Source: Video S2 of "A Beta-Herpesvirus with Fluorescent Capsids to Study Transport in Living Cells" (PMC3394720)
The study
The authors build murine cytomegaloviruses (MCMV) that carry, besides the normal gene, an extra copy of the small capsid protein fused to a fluorescent protein, and use live-cell microscopy and single-particle tracking to study virus particles in cells.

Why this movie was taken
It is the drug-treated member of a pair; the other movie shows infected cells without drug. Mouse embryonic fibroblasts were infected with the S-mCherry-SCP virus for 23 h, then given 5 µg/ml nocodazole, which depolymerises microtubules, for 1 h before imaging. The only signal is mCherry on the small capsid protein, shown in false colours from dark blue (dim) to yellow (bright). At this stage the tagged protein is found in the nuclei of infected cells and in spots of varying intensity in the cytoplasm, taken to be enveloped and non-enveloped virus particles. Single panel, 5 frames per second, clock in seconds from 0.0 to 39.0. Scale bar 5 µm.

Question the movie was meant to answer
How do the fluorescent spots in the cytoplasm behave over time in a cell treated with nocodazole?

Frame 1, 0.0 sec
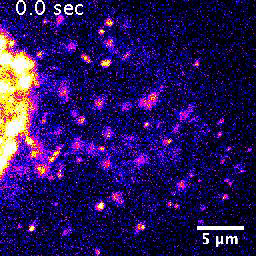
This fibroblast is about a day into MCMV infection and has become a capsid factory. In herpesviruses generally, capsids assemble and take up DNA in the nucleus, cross the nuclear envelope, and gain tegument and a final envelope in the cytoplasm before leaving the cell. A particle over 100 nm wide diffuses slowly through crowded cytoplasm, so capsids and virus-carrying vesicles usually ride dynein and kinesin along microtubules. One hour of nocodazole should have removed most of those tracks, and the movie asks what movement remains: confined jiggling, slow drift, or runs on surviving microtubules or actin.

The mCherry-SCP signal is strongest in the large body at the cell's edge of view, almost certainly the nucleus, where dense, uneven patches fit accumulated capsid protein and assembling capsids. Dozens of spots already lie in the cytoplasm, from beside the nucleus to over 20 µm away, so particles had probably spread before the drug acted. Compact spots could be single particles; broader, hazier ones may be clusters, virus-filled compartments or particles out of focus. The label cannot tell enveloped from non-enveloped virus, and one frame cannot reveal motion, so these positions are the baseline.

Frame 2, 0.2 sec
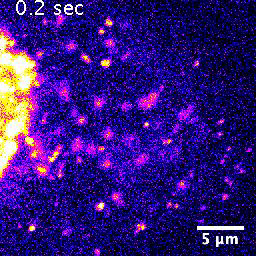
The virus particles hold their places over this fifth of a second: nearly every mCherry-SCP spot, beside the nucleus or far out in the cytoplasm, can be matched to itself with no clear displacement. In other cells, motors carry herpesvirus capsids along microtubules at roughly 1-2 µm/s, which would give a step of 0.2-0.4 µm here, just large enough to notice. The lack of an obvious step fits particles that have lost their tracks, but it is weak evidence, because even in untreated cells many particles pause at any instant, and slow drift or confined diffusion would not yet show.

The nuclear patches of capsid protein also keep their arrangement. The slightly stronger haze through the cytoplasm appears nearly everywhere at once, so it is better read as frame-to-frame signal variation than as capsid protein leaving the nucleus.

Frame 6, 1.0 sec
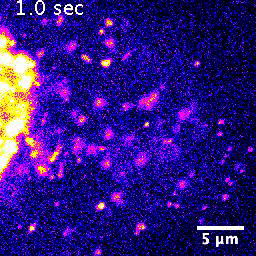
The virus particles are still held in place, and the evidence is now stronger. In 0.8 s, a capsid carried by a motor at the 1-2 µm/s seen in other cells would cover about 0.8-1.6 µm, yet no clearly trackable mCherry-SCP spot makes such a run, either beside the nucleus or far out in the cytoplasm. The small offsets that remain are about 0.05 µm, and at most 0.1 µm. They are not shared across the field, so the cell is not drifting; they reflect slight independent jiggling or the limit of locating a dim spot.

The stillness also limits passive movement. In water, a particle this size would diffuse a couple of micrometres in this time, whereas these stay within about 0.2 µm, and close neighbours keep their spacing. Loss of tracks alone would not pin them so tightly. The cytoskeletal mesh and crowded organelles probably cage them, and some may sit inside membrane compartments or be tethered to them. Paused particles remain an alternative, since rare or intermittent runs would need longer to appear.

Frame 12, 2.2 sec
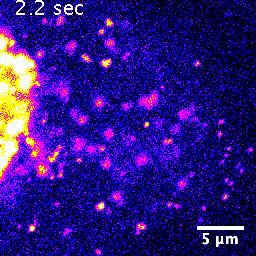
The virus particles stay caged for another 1.2 s, which makes a shared brief pause less likely. A capsid riding a motor continuously at 1-2 µm/s would have gone about 1.2-2.4 µm, yet the clearly trackable mCherry-SCP spots remain within about 0.2 µm of their places, both near the nucleus and in the outer cytoplasm. Paired spots also keep their spacing, so neighbours are not wandering independently as they would if freely diffusing.

The one local change is subtle. A faint, elongated signal in the upper cytoplasm, about 1.4 µm long, becomes shorter and more compact from about 1.6 s, while its centre barely moves. It could be a virus-carrying membrane compartment retracting or turning, or two dim particles shifting in focus; it is too weak to call transport. Restricted local movement therefore remains possible without microtubules, but the particles have made no clear directed run so far.

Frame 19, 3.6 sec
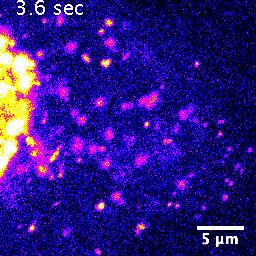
The virus particles remain caged through 3.6 s. The brighter mCherry-SCP spots stay within about 0.2 µm of their places, both beside the nucleus and in the outer cytoplasm, whereas continuous motor transport at 1-2 µm/s would have added 1.4-2.8 µm in this interval alone.

Some weaker structures do change locally. The hazy body beside the large central cluster lengthens slightly toward it from about 2.8 s and stays that way, while the cluster holds its position. A virus-filled compartment could be deforming, or one of several unresolved particles could be shifting inside its cage. Thermal motion, actin or membrane movement could each do this without microtubules, and a small change in focus could look the same.

The faint elongated signal noted earlier stays short and compact through 3.6 s, with its centre in place. This interval therefore does not show whether its parts have drawn together or part of it has moved out of focus.

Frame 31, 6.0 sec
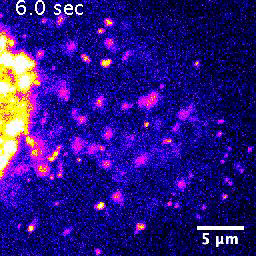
The virus particles remain caged at 6 s. Continuous motor transport at 1-2 µm/s would by now have carried a capsid 6-12 µm, yet the clearly trackable mCherry-SCP spots are still within a few tenths of a micrometre of where they began, both beside the nucleus and far out. Longer watching has not visibly widened their range, as confinement predicts and free diffusion does not.

What moves is local. The rod-like signal just outside the nucleus, nearly straight at 3.6 s, becomes kinked over this interval while staying in place. Several closely packed particles may be shifting against one another, or a virus-containing membrane compartment may be bending; actin or thermal motion could drive either.

The hazy body beside the large cluster becomes compact again from about 4.8 s, so its earlier lengthening did not last and is better read as reversible wobble or a focus change. Some faint peripheral spots also fade or sharpen in place, probably by moving slightly in depth.

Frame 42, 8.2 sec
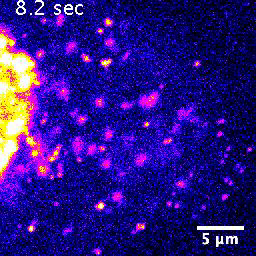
The virus particles remain caged. Over these 2.2 s a capsid on a motor at 1-2 µm/s would have travelled 2-4 µm, but no clearly trackable mCherry-SCP spot leaves its site, near the nucleus or far out. Because the arrest is shared across the cytoplasm and now exceeds 8 s, one brief pause in ongoing transport is an increasingly poor explanation.

The visible changes happen within sites. A small, sharp spot near the nucleus becomes dimmer and broader from about 6.4 s without travelling, and a large hazy body in the outer cytoplasm loses its compact core by 8.2 s. Both probably reflect small shifts in depth, though particles rearranging inside a virus-filled compartment could also blur the larger one. Neither shows virus being released or broken down.

The rod-like signal beside the nucleus stays in place with its bend and still looks beaded, which favours several packed particles over one long object without excluding a shared membrane compartment.

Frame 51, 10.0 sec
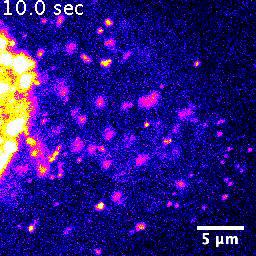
The bright virus particles stay caged through 10 s, with no clear directed run among the trackable mCherry-SCP spots. Motor transport at 1-2 µm/s would have carried a capsid another 1.8-3.6 µm. Even the small particle about 2 µm from the large central cluster keeps its distance, neither joining the cluster nor leaving it. This fits cargo without usable tracks, held by the surrounding cytoplasm or tethered to membrane, though the movie cannot say which.

One object is looser. A very dim, hazy signal near the lower outer edge shifts about 0.4 µm in this interval and is now nearly 0.9 µm from where it lay at the start. That is far slower than a motor run, and slow diffusion, actin or membrane movement could produce it.

The rod-like signal beside the nucleus looks straighter and less beaded by 10.0 s, while its ends stay close to where they were. Its earlier kink was therefore probably a reversible local rearrangement. The hazy outer body also regains some compactness, which supports a passing depth shift or internal rearrangement rather than loss of virus.

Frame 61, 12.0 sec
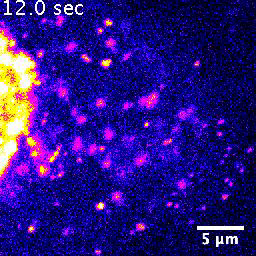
The virus particles remain caged through 12 s, and the pairs of particles in the outer cytoplasm make the point best. Two neighbours about 0.6 µm apart keep their spacing and orientation, as does the nearby line of three faint spots. If a particle still lies within 0.2-0.3 µm of its start after 12 s, its effective diffusion is roughly a thousand times slower than expected for its size in water. Such strong restraint probably needs a cytoskeletal mesh, crowded organelles or membrane tethering in addition to the loss of motor tracks.

Small changes stay local. Beside the nucleus, the short file of dim signal next to the rod-like structure fades along its length, leaving its brighter end in place, which could be a dim particle moving out of focus or a compartment tilting. The faint outer spots also vary in brightness without travelling, so this gives no evidence that virus is being lost or released.

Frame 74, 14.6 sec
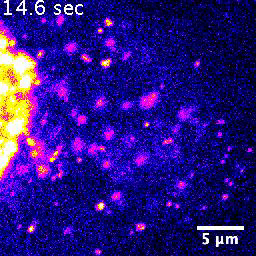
The virus particles remain caged through 14.6 s: motor transport at 1-2 µm/s would have carried a capsid another 2.6-5.2 µm, yet no clearly trackable mCherry-SCP spot makes a run, and the close pairs in the outer cytoplasm keep their spacing and orientation.

The particles are not rigidly fixed, however. In the peripheral line of three, the faintest member becomes distinct by about 13.8 s and stays so without moving sideways, probably because it shifted slightly in depth within its cage. Beside the nucleus, the faded file of signal next to the rod-like structure is visible again, so its dimming was reversible, which favours a focus shift or tilt over loss of virus. The two-lobed hazy outer body merges into one rounder haze from about 13.8 s, as if particles or a compartment rearranged locally. Thermal or actin-driven jostling could explain all three without microtubules.

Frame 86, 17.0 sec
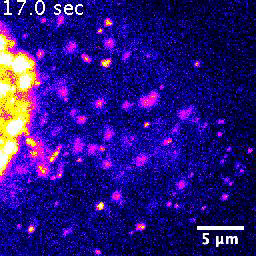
The virus particles remain caged through 17 s, and their local rearrangements keep reversing. No clearly trackable mCherry-SCP spot makes a run, although motor transport at 1-2 µm/s would have carried a capsid another 2.4-4.8 µm. The small particle beside the large central cluster shifts by no more than about 0.2 µm.

The hazy outer body, which had rounded up at 14.6 s, is slightly elongated again from about 15.4 s, while its centre stays put. Its parts had therefore probably not fused lastingly; several particles or a flexible membrane compartment may shift back and forth within one site, or slightly in depth. In the peripheral line of three, the member that sharpened by 14.6 s remains visible, while the middle member dims slightly without leaving the line; small movements in depth could explain both. Beside the nucleus, the rod-like signal loses its beads and looks continuous, as it did at 10 s, so beading remains a poor guide to whether it is one compartment or packed particles.

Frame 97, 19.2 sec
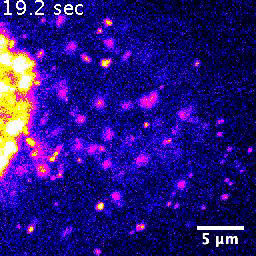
The virus particles remain caged through 19.2 s, about halfway through the recording. Steady motor transport at 1-2 µm/s would by now have carried a capsid roughly 19-38 µm, enough to cross most or all of this view, yet no clearly trackable mCherry-SCP spot makes a run. The small particle beside the large central cluster still keeps its distance.

The hazy outer body draws in again from about 18.0 s, its two lobes giving way to a rounder core at the same site. It has now alternated between these forms more than once, which fits particles or a flexible compartment jostling within a cage, or moving slightly in depth, better than stepwise fusion or breakup. Beside the nucleus, the rod-like signal looks beaded and slightly kinked again by 19.2 s, with its position unchanged.

The arrest fits loss of microtubule tracks, but attributing it to nocodazole still depends on the untreated cells.

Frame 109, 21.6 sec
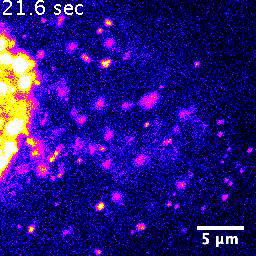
The bright virus particles remain caged through 21.6 s, but one dim object does travel. Motor transport at 1-2 µm/s would have carried a capsid another 2.4-4.8 µm, yet the clearly trackable mCherry-SCP spots stay within about 0.2 µm of their 19.2 s positions, and the close outer pairs keep their spacing.

The very dim signal near the lower outer edge moves about 0.8 µm between 19.2 and 21.6 s and can be followed without a break, stretching and blurring on the way before tightening into a compact spot. It has now covered about 2 µm since the start. At roughly 0.3 µm/s this is well below the usual motor speed; actin, membrane movement, diffusion in a looser region or a surviving microtubule could each carry it.

A small particle touching a hazier body midway between the nucleus and the outer cytoplasm becomes sharper and brighter from about 20.0 s. The two look more distinct, but their centres have hardly separated, so the particle has probably shifted slightly in depth rather than budded from or left a compartment.

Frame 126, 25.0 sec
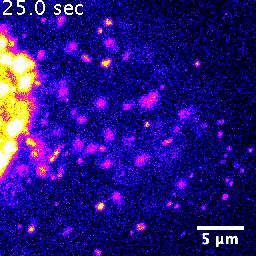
The bright virus particles remain caged through 25.0 s. Motor transport at 1-2 µm/s would have carried a capsid another 3.4-6.8 µm, yet no clearly trackable mCherry-SCP spot makes a run, and the close outer pairs keep their spacing. Particles in thin peripheral cytoplasm are as confined as those near the nucleus, so crowding around the nucleus alone cannot explain the restraint.

The large central cluster keeps its site and its graded form, brightest away from its small neighbour and tailing off toward it. Brief grain in its outline does not amount to a separate lobe; nothing separates from it, and the neighbour neither joins nor leaves.

The particle that sharpened beside a hazier body by 21.6 s has dimmed again without parting from it, which supports a depth shift over budding. The dim signal at the lower outer edge, which had just moved, now slows and shifts by only about 0.3 µm. Its movement is therefore intermittent, as expected for cargo that is held and released by turns, though slow diffusion could also look this way.

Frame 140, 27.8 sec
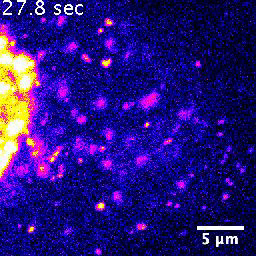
The virus particles remain caged through 27.8 s. Motor transport at 1-2 µm/s would have carried a capsid another 2.8-5.6 µm, yet no clearly trackable mCherry-SCP spot makes a run, and the two outer neighbours about 0.6 µm apart keep their spacing and orientation. The isolated particle far out in the cytoplasm shifts by only about 0.1 µm. Even the dim signal at the lower outer edge is nearly still.

Internal changes again fail to become transport. The large central cluster keeps its site and graded outline and releases nothing. Beside the nucleus, the rod-like signal looks beaded again at the same site.

Several small peripheral particles are dimmer than at 25.0 s but have not left their places. Slight movement in depth could explain this, as could bleaching of the mCherry or frame-to-frame noise, so the dimming is not evidence of capsid breakdown or virus release. The middle member of the peripheral line of three is clearer from about 26.8 s, so the dimming is not uniform.

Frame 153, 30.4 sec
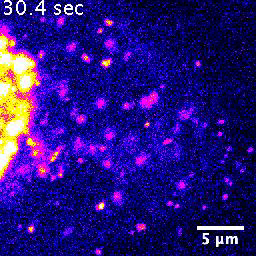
The bright virus particles remain caged through 30.4 s, while slight movement continues. Motor transport at 1-2 µm/s would have carried a capsid another 2.6-5.2 µm, yet no clearly trackable mCherry-SCP spot makes a run, and the close outer pair keeps its spacing.

The large central cluster holds its site and its graded form, with no lasting second lobe, so its contents are not visibly joining or separating. The bright, compact spots in the lower cytoplasm also keep their size and place; small changes in their outline are no larger than the noise and give no sign of particles pairing or parting.

The very dim signal at the lower outer edge shifts by roughly 0.4-0.5 µm and looks narrower by about 29.6 s. That is looser than most particles here, but too short and faint to call directed transport; local drift, actin or membrane movement could each produce it without microtubules.

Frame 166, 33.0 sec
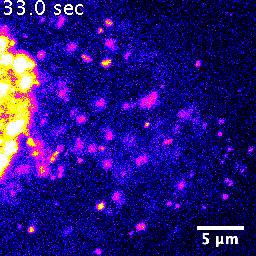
The bright virus particles remain caged through 33.0 s. Motor transport at 1-2 µm/s would have carried a capsid another 2.6-5.2 µm, yet no clearly trackable mCherry-SCP spot makes a run, and the close outer pair keeps its spacing.

The large central cluster stays at its site with the same graded outline, and its small neighbour stays apart. The bright spots in the lower cytoplasm also hold their places, so whatever confines them has not loosened.

The very dim signal at the lower outer edge becomes fainter around 32-33 s but can still be made out when neighbouring moments are combined. It continues to creep, by about 0.3 µm in this interval, and now lies about 2.7 µm from where it began. Such slow wandering fits weakly confined or intermittently carried cargo rather than a motor run. Some other faint peripheral particles dim in place, which bleaching or movement in depth could explain without virus release.

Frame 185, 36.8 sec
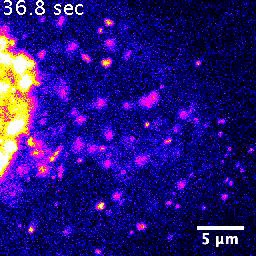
The bright virus particles remain caged through 36.8 s, but the dim object at the lower outer edge moves again. Motor transport at 1-2 µm/s would have carried a capsid another 3.8-7.6 µm, yet no clearly trackable bright mCherry-SCP spot makes a run, and the close outer pair keeps its spacing.

After creeping until about 35.6 s, the dim signal stretches along its path and by 36.4 s lies about 0.9 µm farther on, briefly reaching about 1 µm/s. If it is one object throughout, this short step is fast enough for a motor on a surviving microtubule, but actin, a relaxing membrane tubule or a brief escape from a cage could also produce it. It is too short and faint to decide.

Elsewhere the changes are local. A faint spot over 1 µm from the hazy outer body is clearer by 36.8 s, with no visible path out of that body, so it more likely came into focus than separated from it. The large central cluster keeps its outline and its small neighbour keeps its distance.

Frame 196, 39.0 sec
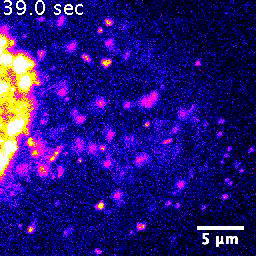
The bright virus particles stay caged to the end of the recording at 39.0 s. A capsid on a motor at 1-2 µm/s would have covered another 2.2-4.4 µm, yet no clearly trackable mCherry-SCP spot makes a run, the close outer pair keeps its spacing, and the large central cluster and its small neighbour stay apart.

The faint spot that became clearer near the hazy outer body dims only slightly and does not travel, which fits a depth shift better than separation. A dim speck beyond the cluster's far end fades in place. The dim object at the lower outer edge slows again and ends about 3.7 µm from its start, an average of only 0.1 µm/s.

Over 39 s the bright particles show local jostling but no sustained transport, with one dim exception. The simplest reading is that losing microtubules removes the tracks, while crowded cytoplasm, actin or membrane tethering probably limits passive spread. In the companion untreated cell more spots travel 1-3 µm, though mostly at only about 0.25-0.5 µm/s. That supports an effect of nocodazole, but it compares one cell with one cell.

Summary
In herpesviruses generally, new capsids leave the nucleus and are carried through the cytoplasm by motors on microtubules. Nocodazole should remove most of those tracks. At 0.0 s, capsid protein fills the nucleus and dozens of mCherry-SCP spots already lie up to about 20 µm away, so spread had probably preceded the drug. From 0 to 39 s the bright, trackable spots stay within a few tenths of a micrometre of their starting places, most within 0.2 µm, whereas continuous motor transport at 1-2 µm/s could cover 39-78 µm.

The restraint is not rigid. Hazy bodies change shape slightly and reversibly, the faint file of signal beside the nucleus fades and returns (12.0, 14.6 s), and several spots brighten or dim in place. The large central cluster keeps its outline. In the outer cytoplasm, one close pair stays 0.5-0.6 µm apart throughout, while another widens from about 0.75 to 0.95 µm, so neighbours can shift slightly on their own. One very dim signal moves much farther, about 3.7 µm. Crowding, actin or membrane tethering probably holds the others, since lost tracks alone would still allow diffusion.

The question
The trackable cytoplasmic spots jiggle within small areas and make no sustained, directed runs. The movie answers this clearly for the bright spots, beside the nucleus and in the outer cytoplasm. A run at 0.75-3 µm/s lasting about 1.5 s should have been noticeable even for a moderately dim spot in the gaps between the stationary ones, and none was found. The dimmest signals and very brief runs are less certain.

The untreated companion cell helps with the cause. Among spots followed for at least 10 s, 8 of 49 there moved more than 1 µm, against 2 of 77 here, and the typical displacement over 10 s was about 0.20 against 0.08 µm. That supports a need for microtubules. However, the untreated spots mostly moved at 0.25-0.5 µm/s, so the missing 1-2 µm/s runs do not by themselves distinguish the two cells; the loss of slower, longer journeys does. Each condition is one cell, and microtubules are not visible. In work on an alphaherpesvirus, nocodazole abolished processive capsid movement while an actin drug did not (PMC8402756). Enveloped and non-enveloped particles cannot be separated.

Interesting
1. Particles are held more tightly than track loss predicts. Those staying within about 0.2 µm for 39 s spread thousands of times more slowly than expected in water. I am confident of the confinement, but not of its cause. Actin disruption, membrane markers and inert beads of similar size could separate mesh, tethering and crowding.

2. One very dim signal near the lower outer edge is mobile. It drifts about 0.9 µm by 10 s, moves about 0.8 µm between 19.2 and 21.6 s, slows, then steps about 0.9 µm between 35.6 and 36.4 s. Movement is fairly certain, and its identity is well supported to 35.6 s but less so across the last step. Whether diffusion, actin, membrane movement or a surviving microtubule carries it is a guess; brighter volumetric tracking with labelled tubulin and actin would test it.

3. Some particles lie in files, such as the peripheral line of three, still aligned at 39.0 s. They may mark former tracks, actin fibres or a membrane tubule, or align by chance. This is a guess; imaging tubulin, actin and membranes before and after the drug would test it.

